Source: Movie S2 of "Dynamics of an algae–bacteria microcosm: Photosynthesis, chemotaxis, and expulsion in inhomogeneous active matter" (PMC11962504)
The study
The authors mix the bacterium Bacillus subtilis, which needs oxygen and swims towards it, with a flagella-less, non-swimming mutant of the green alga Chlamydomonas reinhardtii (CC477, bld1-1), which makes oxygen when lit. They film how both are distributed over time and model it mathematically.

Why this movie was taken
It is the high-bacteria case (5 × 10^8 bacteria per cm3, 5 × 10^6 algae per cm3); another movie uses five times fewer bacteria. The cells start evenly mixed in a sealed chamber 300 µm deep. A shaft of visible light, roughly octagonal, mean radius about 220 µm (the caption's 440 µm is probably the diameter), stays on at the centre; its edge is not drawn. Left: fluorescence, bacteria expressing mVenus, shown in orange. Right: brightfield, algae as dark spots, often in pairs. 20x objective. Printed clock 0 to 60 min; 13 frames, so probably about 5 min apart. Scale bars 0.1 mm; the two panels differ in magnification.

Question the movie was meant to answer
At high bacterial density, how do the distributions of bacteria and algae change, if at all, during continuous local illumination?

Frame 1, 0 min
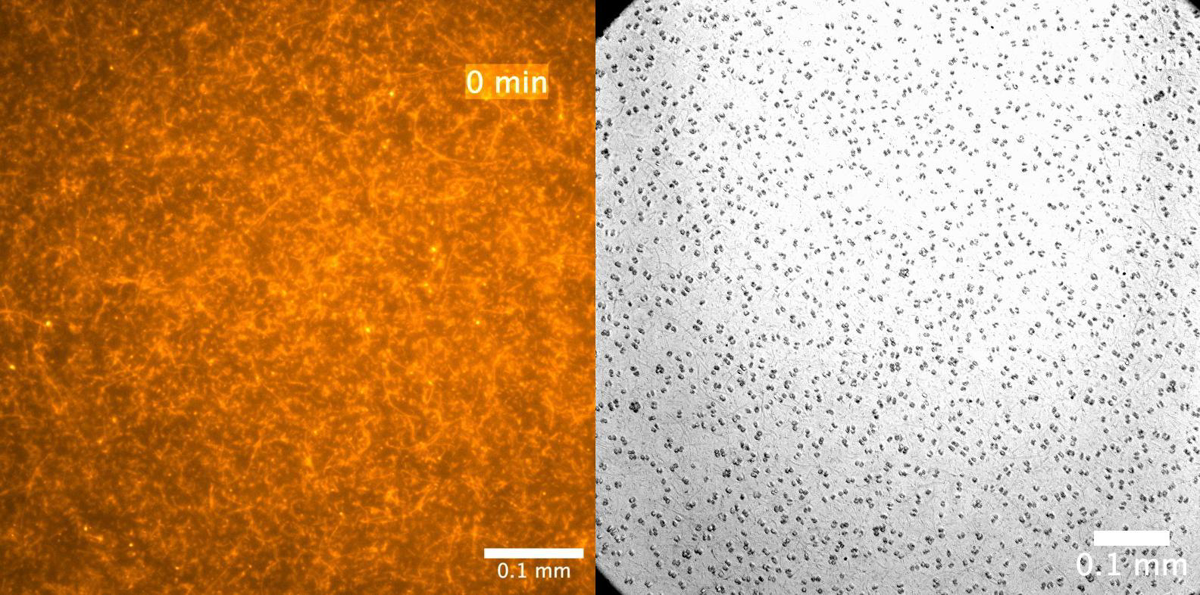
This microcosm couples an oxygen producer to an oxygen consumer. In light, *Chlamydomonas* releases oxygen by photosynthesis, while *Bacillus subtilis* respires it and, in other work, biases its run-and-tumble swimming up oxygen gradients through the sensor HemAT and the chemotaxis pathway. In a sealed chamber, roughly 100 bacteria per alga could probably deplete dissolved oxygen within minutes, leaving illuminated algae as the main source. The experiment asks whether local light creates an oxygen oasis that redistributes the bacteria. Because bld1-1 algae lack flagella, they cannot swim towards or away from light, so any displacement beyond settling or diffusion would implicate fluid flow or pushing by bacteria.

At the start, both populations are still broadly mixed. The mVenus bacteria form a dense mat of short rods and long threads throughout the field, without a sharp accumulation or depleted ring; the dimmer flank probably reflects uneven excitation. The threads may be chains of undivided cells or blurred swimming tracks, which one frame cannot distinguish. The algae are scattered individually and in pairs, probably daughters that have not separated, with no cleared zone. Oxygen itself is not imaged, so any gradient must be inferred from how the bacteria respond.

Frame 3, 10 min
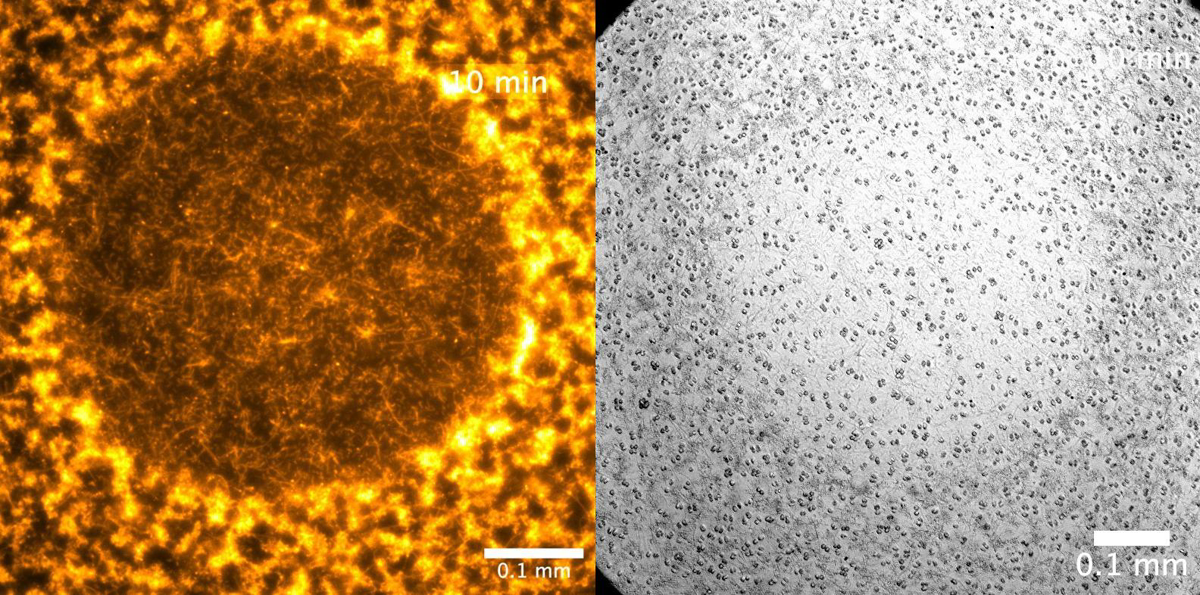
The light shaft has split *B. subtilis* into two states within minutes. By 5 min, bacteria outside a disc about 0.45 mm across, close to the expected illuminated diameter, have gathered into bright mVenus clumps separated by voids; inside, rods and threads remain fine and dispersed. By 10 min the interior is dimmer and the clumped rim brighter. Probably the unlit bacteria exhausted their oxygen, lost swimming power and clustered, while algal oxygen keeps those inside motile. A rim would form if swimmers straying out, or drawn inwards, stall where oxygen runs out.

The simple expectation of a bright oasis is thus not met, but the dim interior need not mean fewer bacteria: swimmers may spread through the chamber depth while stalled cells settle into focus, and the light may bleach mVenus. Hazy brightfield patches outside the disc support real clumping.

Algae still occupy the lit zone but look slightly sparser by 10 min, a tentative hint of outward transport by bacterial stirring.

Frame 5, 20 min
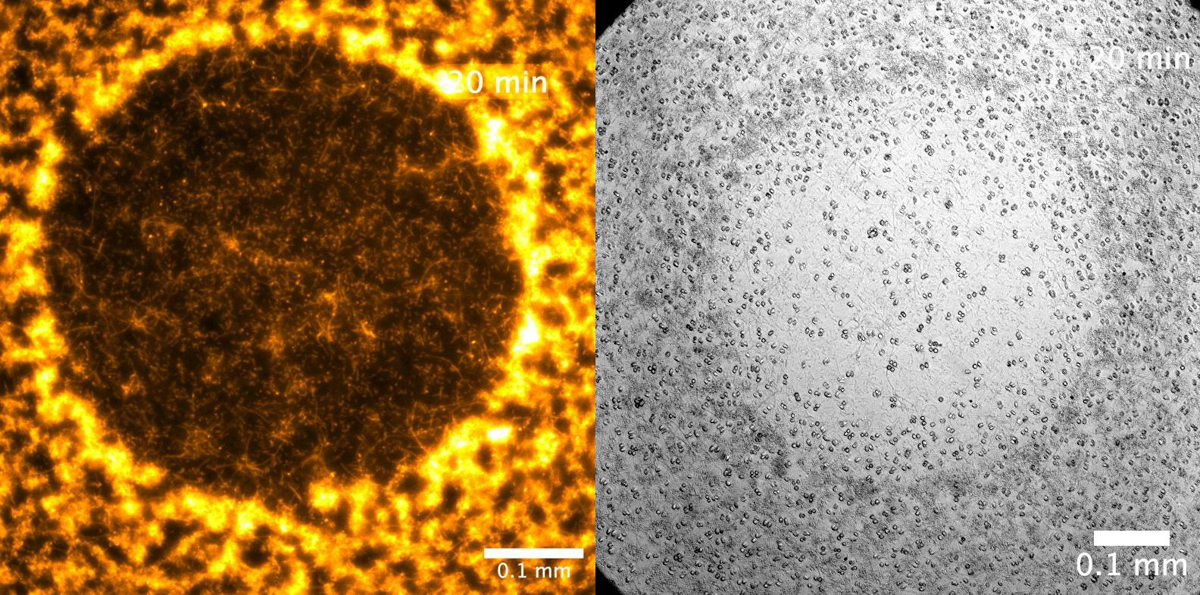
The lit zone is now probably losing bacteria rather than only hiding them, as *B. subtilis* piles up at its margin. Inside, the diffuse mVenus haze fades faster than individual rods and threads, opening dark gaps, while the patchy rim closes into a nearly continuous band around a disc about 0.48 mm wide. Brightfield haze thickens just outside the same boundary, so bleaching cannot explain the ring. The falling haze also weakens my earlier idea that swimmers merely spread through the depth. Probably bacteria sustained by algal oxygen swim out past the lit edge, lose speed as oxygen falls, and seldom return.

The hint of algal displacement strengthens: the centre is clearly sparser by 20 min, with more algae near the disc's margin. Since these algae cannot swim, moving bacteria probably jostle them or drive flows; the small interior bacterial clusters rearrange between frames, consistent with stirring. Trapping among stalled bacteria could hold the algae outside, but individual paths cannot be followed.

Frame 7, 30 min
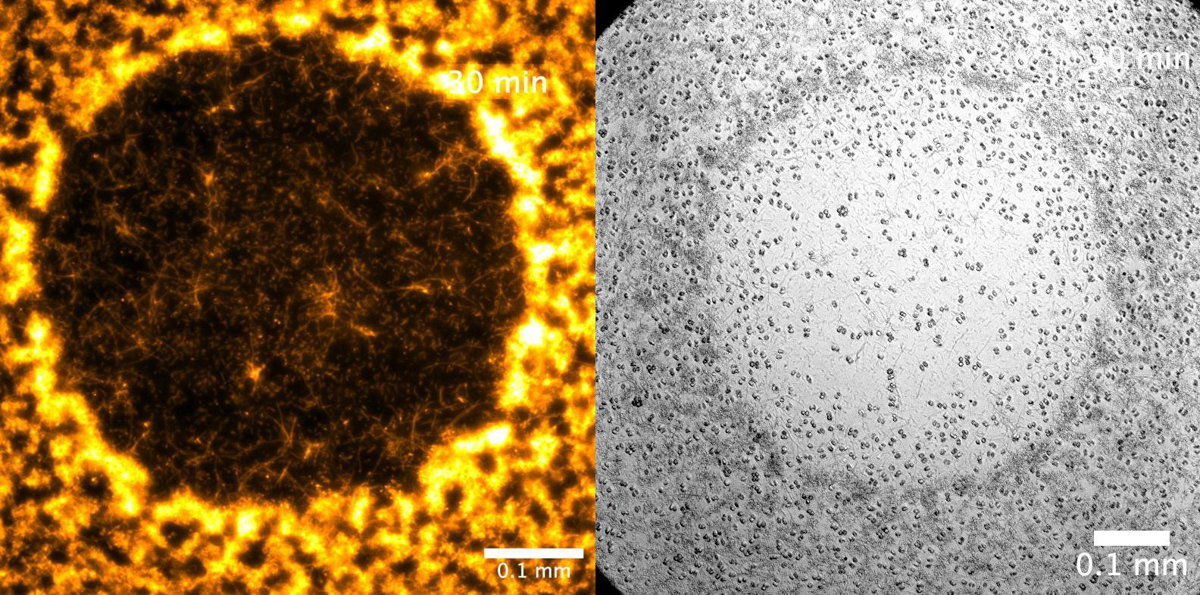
The lit zone keeps exporting *B. subtilis*, and what remains is increasingly the cells that travel least. The diffuse mVenus haze between threads falls further, while long curved threads stand out, also in brightfield. They are therefore probably real chains of undivided cells, which in other *B. subtilis* work belong to a sessile state, distinct from separated swimmers (PMC13277317). Single swimmers would leave and stall outside, so loss would favour the motile fraction; bleaching or settling may contribute to the dimming.

The chain clusters behave in two ways. Two near the centre hold their places within a few micrometres, suggesting attached or settled cells, but at least two others appear to shift about 40 and 70 µm towards the margin. Something therefore still moves large, probably non-motile objects inside the lit zone, which fits stirring by the remaining swimmers.

The margin barely moves, at about 0.49 to 0.50 mm across, and a distinctive loop of clumped bacteria there keeps its shape, as expected of stalled cells. Brightfield haze now forms a sharper band along that edge, supporting local accumulation.

Algae remain scattered across the disc without clear further thinning, so their outward transport has probably slowed, or is too gradual to read over ten minutes.

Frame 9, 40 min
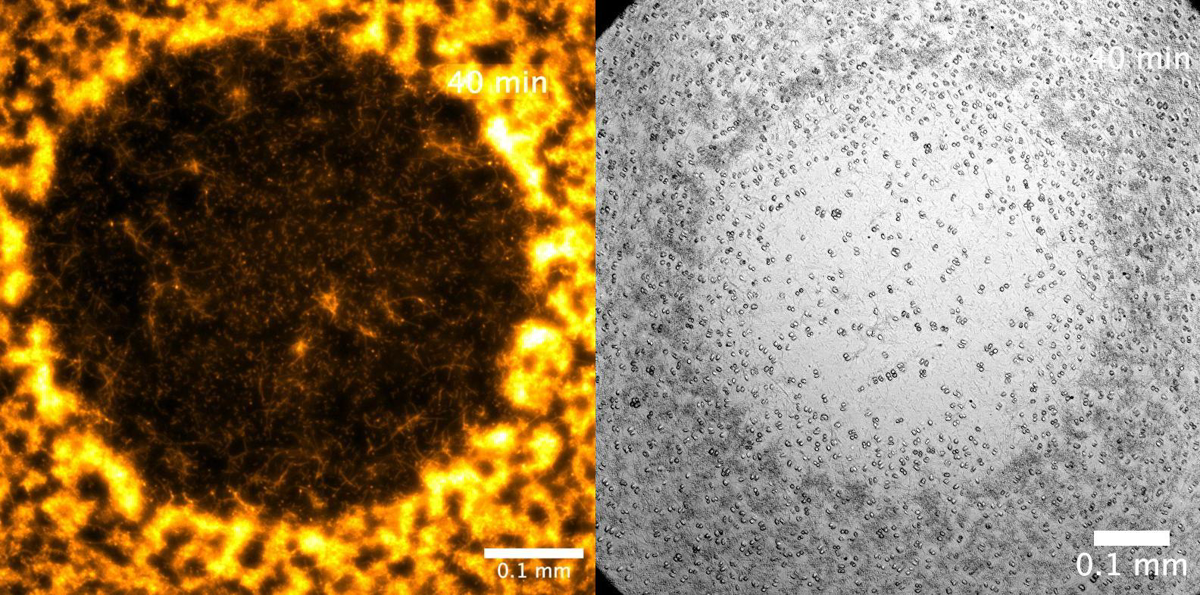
Oxygen is probably reaching further out of the lit zone now: with fewer *B. subtilis* inside to respire it, cells on the rim's inner face may regain motility and disperse. The cleared zone has edged outward by about 10 µm all round and nearly 20 µm along one arc, reaching about 0.52 mm across, and the nearly continuous mVenus rim has split into broader, porous clumps. One solid stretch now has a gap and a hollow, and the bank beside it has lost its innermost wall, though a loop set slightly further out keeps its hollow, so many cells there stay stalled. Brightfield haze outside thickens and spreads into a wider, patchier band.

A chain tangle that had drifted towards the margin now appears to return about 55 µm towards the stationary central cluster, so transport inside the lit zone runs both ways, as stirring would produce. Long chains look fainter in both channels, but both channels are also in softer focus, so the chains need not have left or broken up.

Some algae rearrange while a conspicuous clump barely moves, arguing against strong, coherent outflow; further algal depletion is slight at most.

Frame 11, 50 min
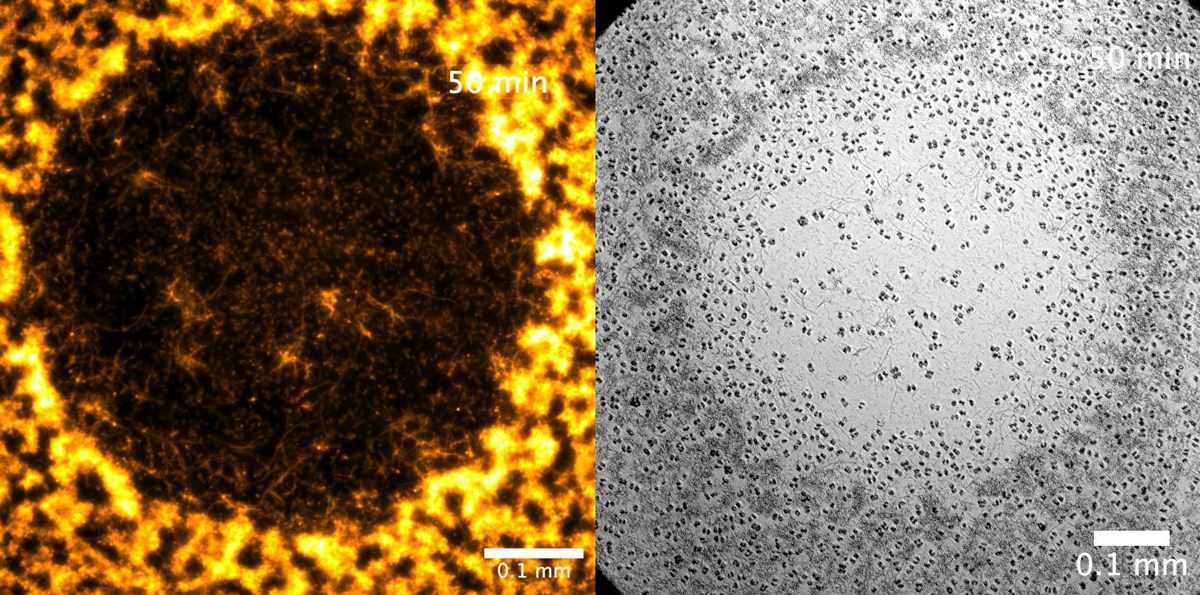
The lit zone is still kept clear and still being stirred, while *B. subtilis* at its margin slowly gives way. The disc widens again, on all sides and about as fast as in the previous ten minutes, to about 0.54 mm. The rim keeps eroding: its bright clumps separate further and one segment of the bank thins and breaks apart, yet a loop lying deeper in another bank still keeps its hollow. This fits oxygen reaching cells on the inner face and restoring motility there, though flow could also pull clumps apart. Beyond the rim the mesh of clumps hardly changes, as expected of cells that remain stalled.

Chain tangles move in different directions. One appears to travel inward, mostly early on, while another shifts some 50 µm outward and the central cluster stays put. Local stirring explains this better than one coherent outflow. Long chains are conspicuous in both channels, now in sharper focus.

A recognisable clump of algae, nearly still over the previous ten minutes, moves about 45 µm, partly outward, although these cells cannot swim. Algae remain sparse centrally and denser near the margin, perhaps slightly more so, but sharper focus also makes them darker, so a further change in the whole population stays tentative.

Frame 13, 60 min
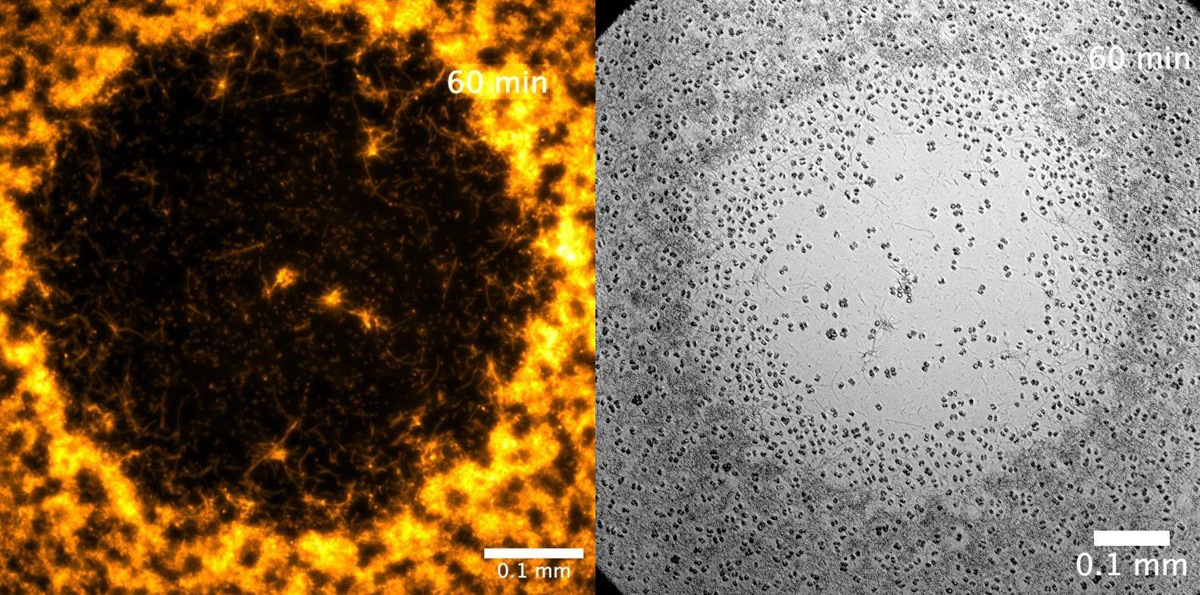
By one hour the light has probably driven both populations outward, although only *B. subtilis* can swim. Between 55 and 60 min the diffuse mVenus haze inside falls by about a third and single rods thin out. Fine bacterial texture also drops in brightfield, which is as sharp as at 50 min, so much of this loss is probably real and consistent with continued export of motile cells. The disc has stopped widening, at about 0.54 mm across. Gaps in one flank partly refill, but the brightest rim clumps fade, so stalling of arriving swimmers probably now roughly balances dispersal.

Remaining chains gather into compact tangles. One appears to travel roughly 0.1 mm inward over ten minutes, forming a row with the stationary central cluster and a third, though another tangle vanishes meanwhile and identities are not certain. The same row appears in brightfield, turned by a quarter because the two panels are, with several algae clustered at the newly arrived tangle, perhaps swept up and snagged.

Algae are now clearly sparser centrally and crowded inside the margin, strengthening outward transport. In other work, more active *B. subtilis* move passive particles further (PMC9145994). Algae probably random-walk faster among active swimmers and linger where bacteria are still, without needing coherent outflow.

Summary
Lit *Chlamydomonas* make oxygen and *B. subtilis* consumes it. Locally lit algae therefore probably divide the chamber into an oxygenated zone, where bacteria swim, and an oxygen-poor surround, where they stall. Both populations are well mixed at 0 min. By 5 min, unlit bacteria have clumped around a disc about 0.45 mm wide, and by 20 min their mesh is nearly frozen between frames while the interior keeps rearranging. By then mVenus bacteria also form a nearly continuous bright rim as the lit interior dims; brightfield haze at the same edge supports real accumulation. Probably swimmers stray outward, lose oxygen, stop and seldom return. From about 30 min the rim loosens and the disc widens from 0.50 to 0.54 mm, stopping by 60 min as some gaps partly refill. Inside, the diffuse mVenus haze is nearly gone, leaving sparse rods and tangled chains. The algae cannot swim, yet thin centrally by 20 min and clearly by 60 min, crowding inside the margin. Bacterial stirring probably moves them: chain tangles shift tens of micrometres in different directions, but oxygen was not imaged and few algae could be followed.

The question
At high bacterial density, continuous local light clears both organisms from the lit centre. Bacteria do not end up concentrated around the illuminated algae: they become depleted inside and dense at and beyond the margin, established by 20 min (compare 0, 20 and 60 min). Algae follow more slowly and less completely: central density roughly halves between 5 and 60 min, while the zone just inside the margin gains about 40%. With five times fewer bacteria, the companion movie shows bacteria first gathering over the light and then fading, yet central algae also fall by about half. Expulsion of algae therefore does not require a dense stalled rim. The movie answers clearly for the pattern of bacteria, and fairly clearly for algae, though focus shifts limit the precision. It answers the mechanism only partly: signal gained at the rim and in the visible surround is well below that lost inside, so some bacteria leave the view or the focal plane, or bleach; any brief early gathering could be missed; and stirring, flow and oxygen remain inferred.

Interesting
1. Unlit bacteria form a porous mesh of clumps with voids tens of micrometres wide, rather than a uniform layer of stalled cells. Adhesion, or swimming that fails gradually, could cause this. The pattern is certain, the cause unknown. Compare non-motile and matrix-deficient mutants, and add oxygen to test reversal.

2. Chains inside the lit zone gather into compact, star-like tangles, clearest at 60 min, when the same row of tangles appears in both channels and algae cluster at one. Swimmers may sweep chains together, or chains may adhere and grow into early aggregates that trap algae. I am sure of the tangles, unsure about trapping. Track chains at high frame rate, and use strains that separate fully or cannot swim.

3. The bacterial margin recedes by only about 25 µm from 20 to 60 min, although bacteria inside become scarce. Motility may switch off over a narrow oxygen range, and the stalled rim may respire incoming oxygen and so hold the boundary. I am moderately sure. Combine an oxygen sensor with swimming-speed maps and vary light intensity; direct effects of light on bacteria need an algae-free control.

